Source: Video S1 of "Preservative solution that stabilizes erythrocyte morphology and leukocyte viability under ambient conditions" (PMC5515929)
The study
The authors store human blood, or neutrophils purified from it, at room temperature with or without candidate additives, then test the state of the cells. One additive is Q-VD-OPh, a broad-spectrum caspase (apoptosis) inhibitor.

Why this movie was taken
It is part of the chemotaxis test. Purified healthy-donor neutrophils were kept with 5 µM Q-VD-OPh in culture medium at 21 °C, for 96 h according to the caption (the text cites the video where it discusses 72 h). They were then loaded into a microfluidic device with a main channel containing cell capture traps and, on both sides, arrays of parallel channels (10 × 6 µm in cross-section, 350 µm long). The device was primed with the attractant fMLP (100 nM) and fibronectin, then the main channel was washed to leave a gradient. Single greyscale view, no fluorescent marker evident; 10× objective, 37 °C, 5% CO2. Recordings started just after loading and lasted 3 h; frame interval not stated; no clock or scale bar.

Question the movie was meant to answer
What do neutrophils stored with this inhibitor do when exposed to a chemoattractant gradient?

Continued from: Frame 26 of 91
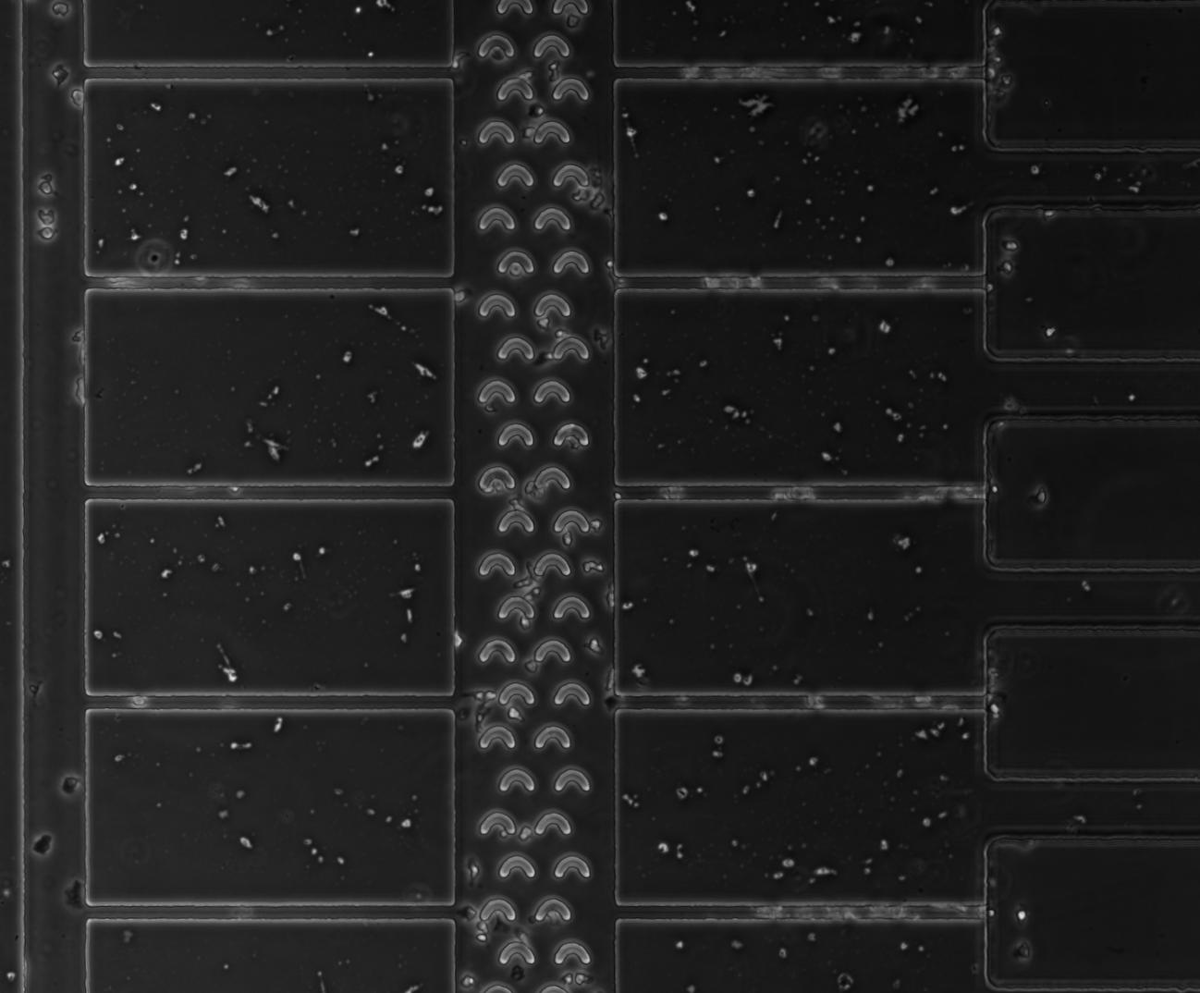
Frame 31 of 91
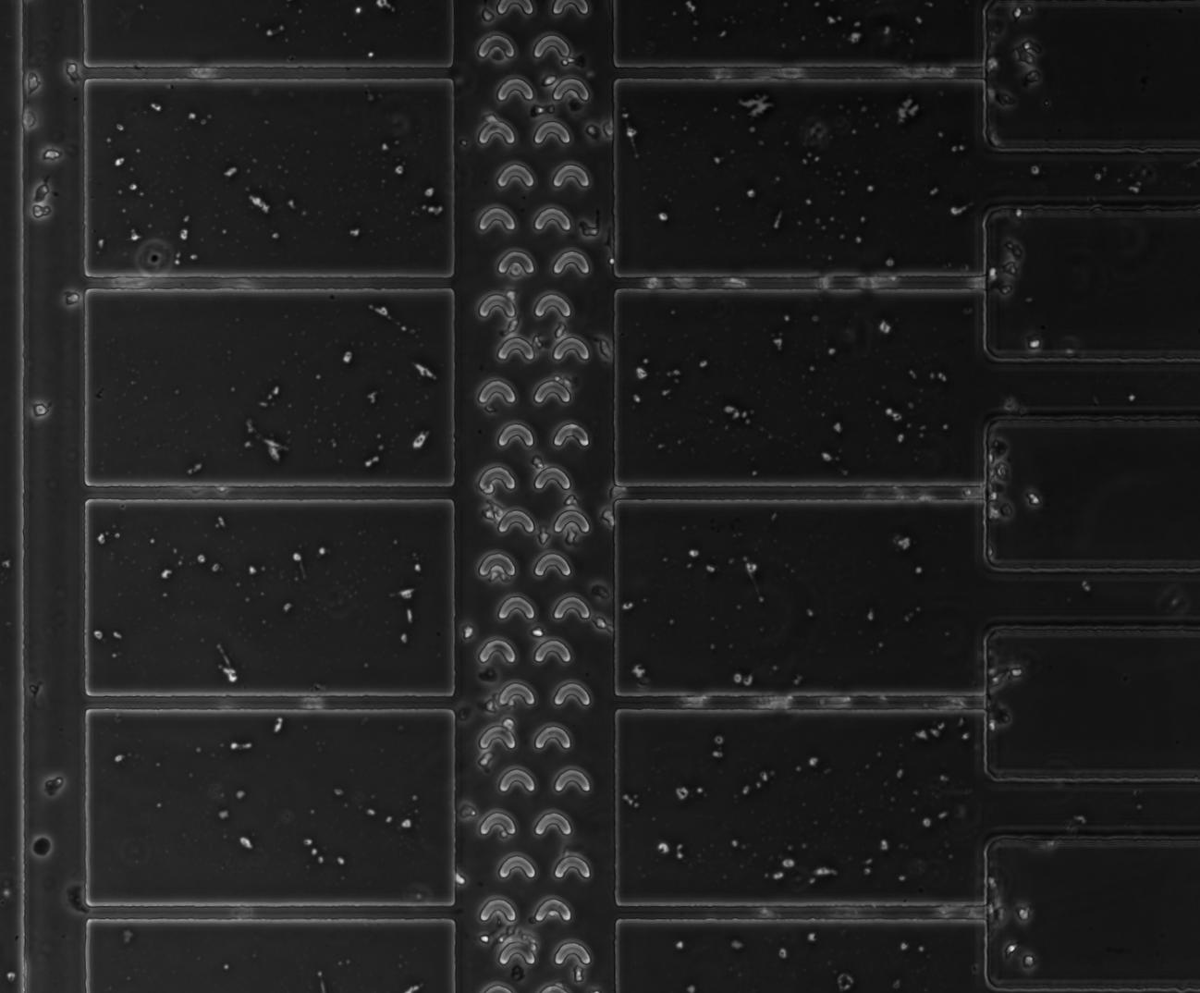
The two arrays now diverge in direction as well as traffic: the right-hand one is delivering stored neutrophils to the far side, while parts of the left-hand one run backward. Beyond the right-hand outlets the count rises from about fifteen cells to about twenty-five, as files in the third and lowest channels thin. New cells refill the second channel and earlier occupants move on.

On the left, the fourth channel's leader, having turned at its outlet, runs steadily toward the main channel, about 165 µm in five intervals, near 17 µm/min with even frame spacing, passing the faint still cell on its way. In the uppermost channel a cell enters from the outer channel and crawls inward at roughly 20 µm/min. The actin and myosin machinery of these cells is therefore sound; what has changed is direction, and weak motility cannot explain the poor export here. The fMLP gradient there has probably flattened or even reversed, though confinement alone sustains straight runs either way. Occupants of the second and third channels barely move, which argues against array-wide flow.

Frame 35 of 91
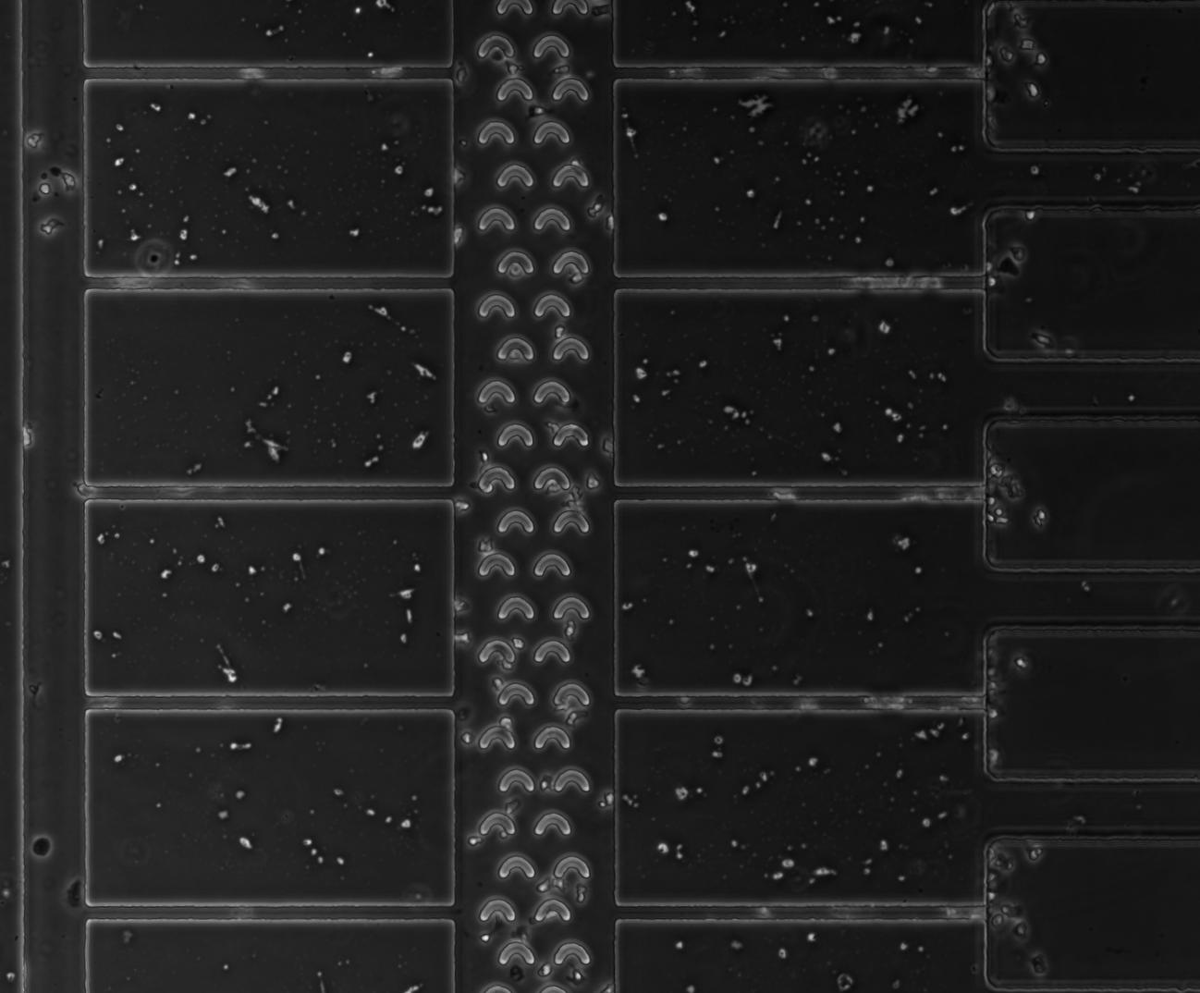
On the left, stored neutrophils now travel back toward the main channel in more than one passage, while the right-hand array still carries cells outward. The fourth left-hand channel's returning cell completed its run and left the passage. In the uppermost channel, the cell that came in from the outer channel covers about 170 µm, near 21 µm/min with even frame spacing, and a second now follows it. Other outer-channel cells probe the third outlet and enter the fourth. Re-entry from outside, at normal speed, strengthens the idea that the fMLP gradient has flattened or reversed here, although exploration followed by confined persistence could suffice. Occupants of the second channel remain nearly still, so this is not array-wide flow.

On the right, the second channel's rear cells catch those ahead and compact into a train near the outlet, so slower cells may delay faster ones even if they cannot stop them. A third-channel entrant runs well inside, so recruitment persists, and the count beyond the outlets creeps up to around thirty.

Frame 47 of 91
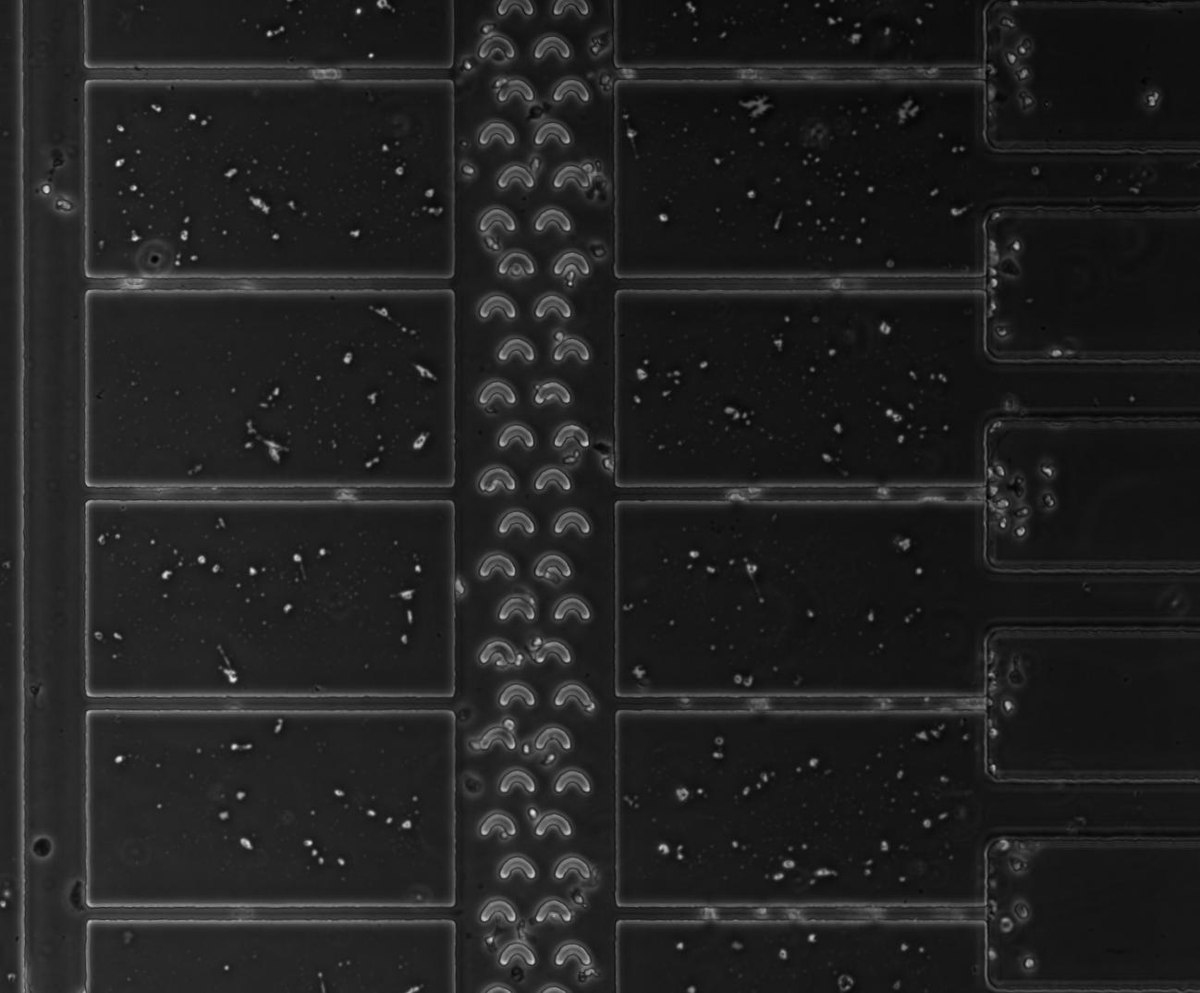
Return traffic in the left-hand array now runs all the way through four of the five channels, while the right-hand array keeps exporting stored neutrophils. In the second left-hand channel a cell from outside crosses to the main channel at about 30 µm/min with even frame spacing, going straight past both long-still occupants; in the third, one completes the same trip past slow occupants and another follows. Those occupants therefore do not plug the passages. In the fourth, a cell crosses to the main-channel mouth. In the uppermost, one inward runner has halted mid-channel for about 20 min; a main-channel cell enters outward, touches it and turns back, and a new runner from outside, near 21 µm/min, reaches it. The outer channel's group has thinned. These cells have kept force generation and polarity, but their bias has changed. Attractant or LTB4 on the main-channel side could draw them, or a flat gradient plus confinement could suffice.

On the right, the second channel's compact train has cleared, and cells beyond the outlets rise from about thirty to about forty. Newcomers occupy the first and lowest channels. Most emerged cells linger by the outlets, though one is already about 155 µm out; once past the steep part of the gradient, they may lose a directional cue.

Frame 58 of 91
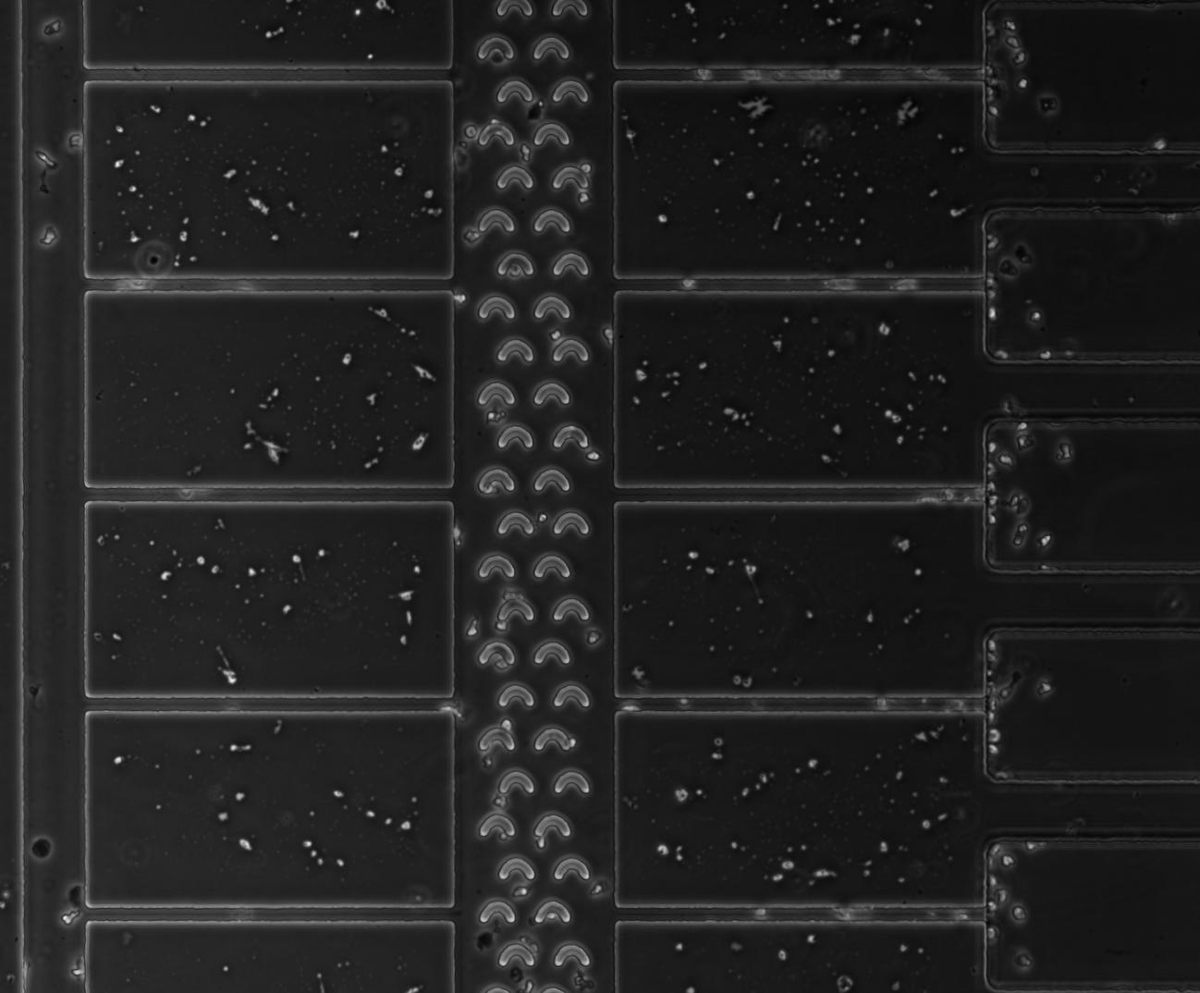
The right-hand array keeps recruiting and exporting stored neutrophils, while return traffic on the left dies away. The uppermost right-hand channel refills with a train of about four cells, and the second gains newcomers. In the third, a cell at the mouth enters and nearly reaches the outlet in about seven intervals, roughly 20 µm/min with even frame spacing. Past the halfway point, late recruits therefore still have the actin and myosin drive for a near-full-speed run. Beyond the outlets, the count rises from about forty cells to about fifty, a few of them more than 150 µm out.

On the left, the uppermost channel's inward runner and the cell that had been halted there move off together, so the halted one was still able to crawl or was pushed; both reach the main channel and nobody replaces them. The third channel's second runner also finishes. A main-channel cell crawls along the wall and noses into the fourth mouth, so outward exploration persists and a strong reversed gradient looks less likely; a flat one is probable. The second channel's two occupants stay put, but the third's resident shuttles over about 50 µm, alive yet uncommitted to either direction.

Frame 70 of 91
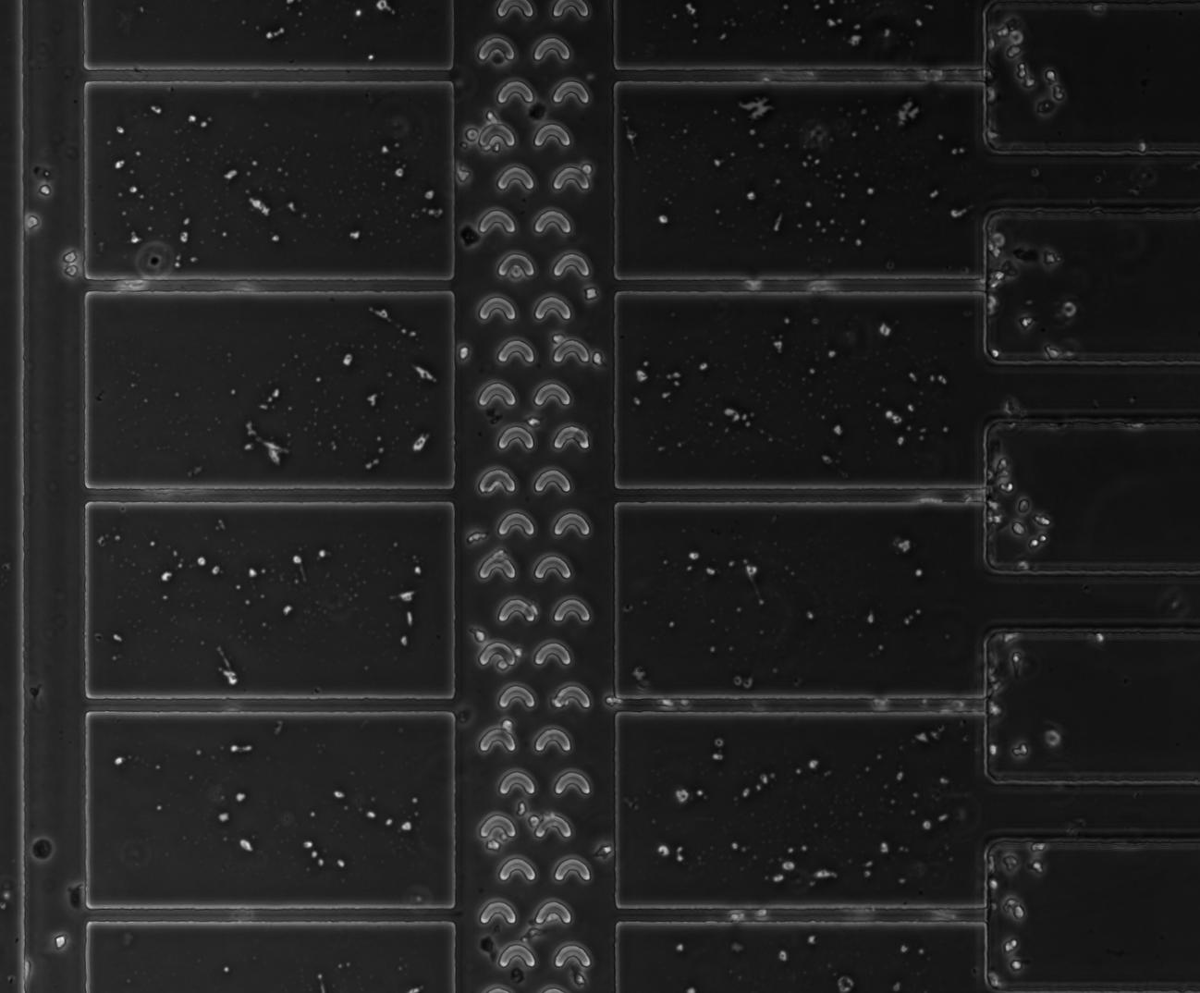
The right-hand array still guides stored neutrophils outward, but its throughput is falling because fewer cells enter: about four in this interval against roughly ten in the one before. Fewer movers remain among the traps, so supply is the simplest explanation, though a fading gradient could contribute. Stalled cells do not close the passages. In the second channel one cell advances and then lingers mid-channel, and a newcomer at about 20 µm/min goes past it; in the lowest, another runs past the bright cell that has long sat there. A cell deep in the fourth drifts back and forth, and the third's small group against the wall near the outlet has not moved, roughly 24 min with even frame spacing, but no new cell has come to test it. A neutrophil from near the traps has just entered the fourth mouth.

On the left, the cell nosing into the fourth mouth withdrew. The second channel's residents stay put, while the third's keeps shuttling over some 40 to 50 µm. Outer-channel cells reposition without visibly re-entering, consistent with a flat gradient. Beyond the right-hand outlets, cells more than 60 µm from the wall rise from about four to ten, so emerged cells are now dispersing, and loss of net traffic is not general loss of motility.

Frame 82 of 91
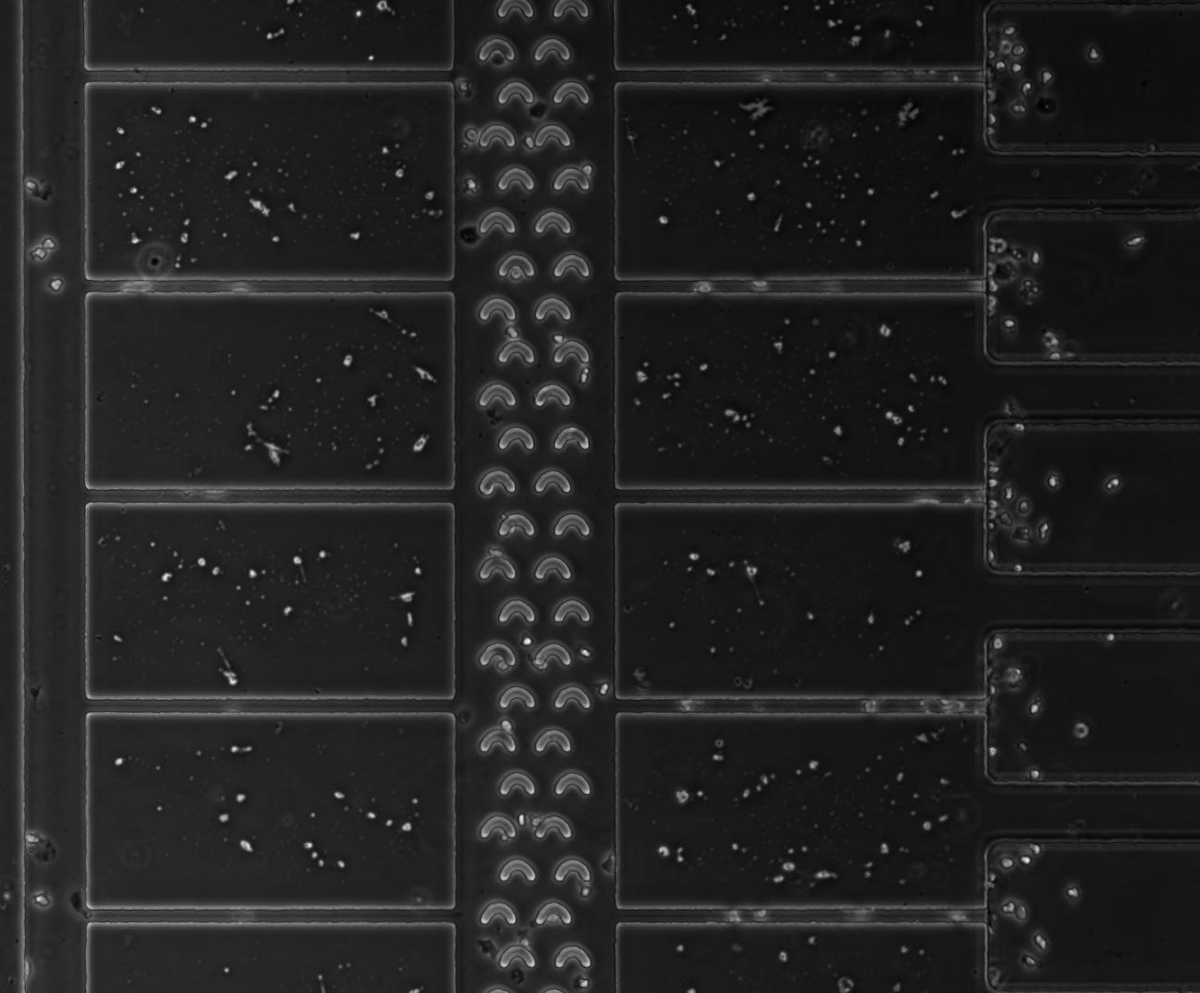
The right-hand array still passes stored neutrophils outward, now as single runners among stalled cells. In the uppermost channel one enters and covers the passage at about 37 µm/min with even frame spacing, crossing several motionless cells without slowing, so these take up only part of the width. The second channel's earlier runner nears its outlet while a slower newcomer, about 85 µm in, approaches the mid-channel resident. In the fourth, the recruit passes a cell stalled near the mouth and travels about 240 µm, and the lowest passes two more. Such spread of speeds probably reflects differing actin and myosin output or adhesion. The third channel's wall-bound group is unchanged for about 48 min, but no cell enters that channel, so it is idle rather than shown to be blocked.

All five visible compartments hold cells well away from the outlet wall, about nine beyond 60 µm, much as before. Random crawling, residual fMLP ahead or mutual repulsion could each keep them dispersed.

On the left, an outer-channel neutrophil pushes into the second outlet as far as the resident there, then withdraws; the third channel's resident still shifts back and forth. Healthy crawlers and stalled cells still coexist.

